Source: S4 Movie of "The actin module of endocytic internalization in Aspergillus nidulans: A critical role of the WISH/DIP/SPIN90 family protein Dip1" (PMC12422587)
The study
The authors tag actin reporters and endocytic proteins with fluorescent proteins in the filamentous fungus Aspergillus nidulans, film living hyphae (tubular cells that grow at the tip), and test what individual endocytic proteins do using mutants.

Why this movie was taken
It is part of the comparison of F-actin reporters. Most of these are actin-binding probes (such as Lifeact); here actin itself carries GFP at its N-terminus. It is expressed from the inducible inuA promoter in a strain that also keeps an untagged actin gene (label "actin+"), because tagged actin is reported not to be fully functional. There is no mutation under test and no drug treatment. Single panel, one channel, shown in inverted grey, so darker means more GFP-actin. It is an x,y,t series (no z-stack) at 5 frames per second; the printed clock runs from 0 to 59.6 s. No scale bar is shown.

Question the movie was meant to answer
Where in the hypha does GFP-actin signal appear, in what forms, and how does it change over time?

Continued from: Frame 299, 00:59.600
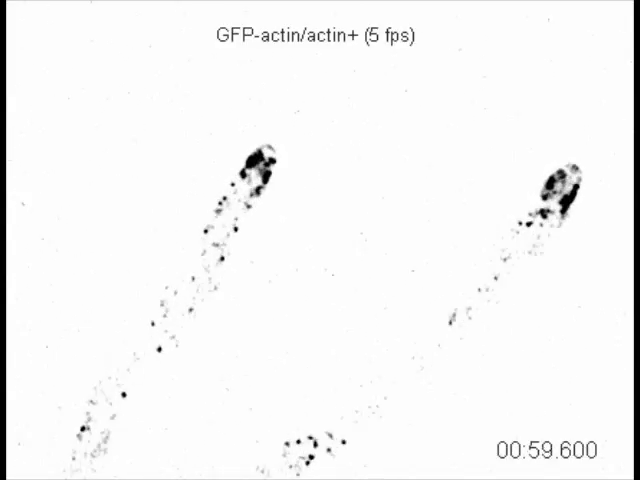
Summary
Growing *A. nidulans* hyphae add membrane at the apex and recover it just behind, where actin patches help pull endocytic vesicles inward. Throughout the movie, GFP-actin marked a dense patch collar behind a weakly labelled apical dome, with sparser cortical patches farther back. Both tips advanced steadily in 60 s, by nearly 0.3 of a hyphal width on the left and about a quarter on the right, while the cortex farther back did not shift with them. The collars went forward too, as the *A. nidulans* collar is known to do during growth (PMC5880334); their texture changed but they persisted.

Behind them, patches followed a common course on independent schedules: assembly over about 1–4 s, a fixed compact phase, then often a late wander or slide before loss. Well-isolated strong patches usually stayed bright for about 8–14 s, some longer; many briefer gaps were momentary dips of a patch that stayed in place. Several patches moved 0.2–0.5 of a hyphal width at the end, some toward the tip and some away (5, 25–29, 33–36 and 46–49 s), which fits release from the membrane with a vesicle. Final loss often took only 0.2–0.4 s. Arp2/3 assembly followed by severing, probably by cofilin, is one explanation, but departure from the single focal plane fits such speed at least as well, since actin subunits reside 1–2 s in fission yeast patches that last about 20 s (PMC6977972).

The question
The movie answers it largely for patches and only partly for other structures. GFP-actin appears in crowded subapical collars, in scattered cortical puncta and, weakly, in the apex and cytoplasmic haze (0, 16 and 59.6 s). The forms are compact patches, pale clusters and occasional short streaks. Change over time is clear for isolated patches, such as the right mid-region patch that was strong from about 21.6 s, intact at 30.6 s and gone at 30.8 s. Collar patches overlap too much for individual lifetimes. No clear cable appears, whereas a Lifeact movie of the same study shows thin filaments between patches as well. A single plane and possible poor incorporation mean cables cannot be excluded here. Without an endocytic marker, calling the patches endocytic is inference.

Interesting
1. The right hypha's mid-region assembles a series of patches (present at about 0–15, 12–22, 21.6–30.6, 39–53 and 46–58 s). They occupy distinct neighbouring positions, about a third to two thirds of a hyphal width apart, except that the 12–22 s and 39–53 s patches nearly coincide. This could mean a persistent cortical domain with several sites. Recurrence is fairly certain, reuse of an exact site is not. Imaging an early coat protein with actin and mapping positions against random placement would test it.

2. A patch-poor stretch separates that region from the right hypha's distant patch group throughout. The labelled outline tapers to almost nothing there and widens again beyond it, so the hypha most likely leaves the focal plane; a real gap in endocytosis is less likely. A z-stack with a membrane marker would decide.

3. Patches can form ahead of the left collar (apical shoulder, about 45–49 s, with another punctum there from about 52 s until the collar band joined it at about 55–56 s). Endocytosis may reach into the secretory zone, or this may be exocytosis-related actin. Presence is fairly certain, function unknown. Co-imaging an endocytic coat protein and a secretory-vesicle marker could distinguish them.

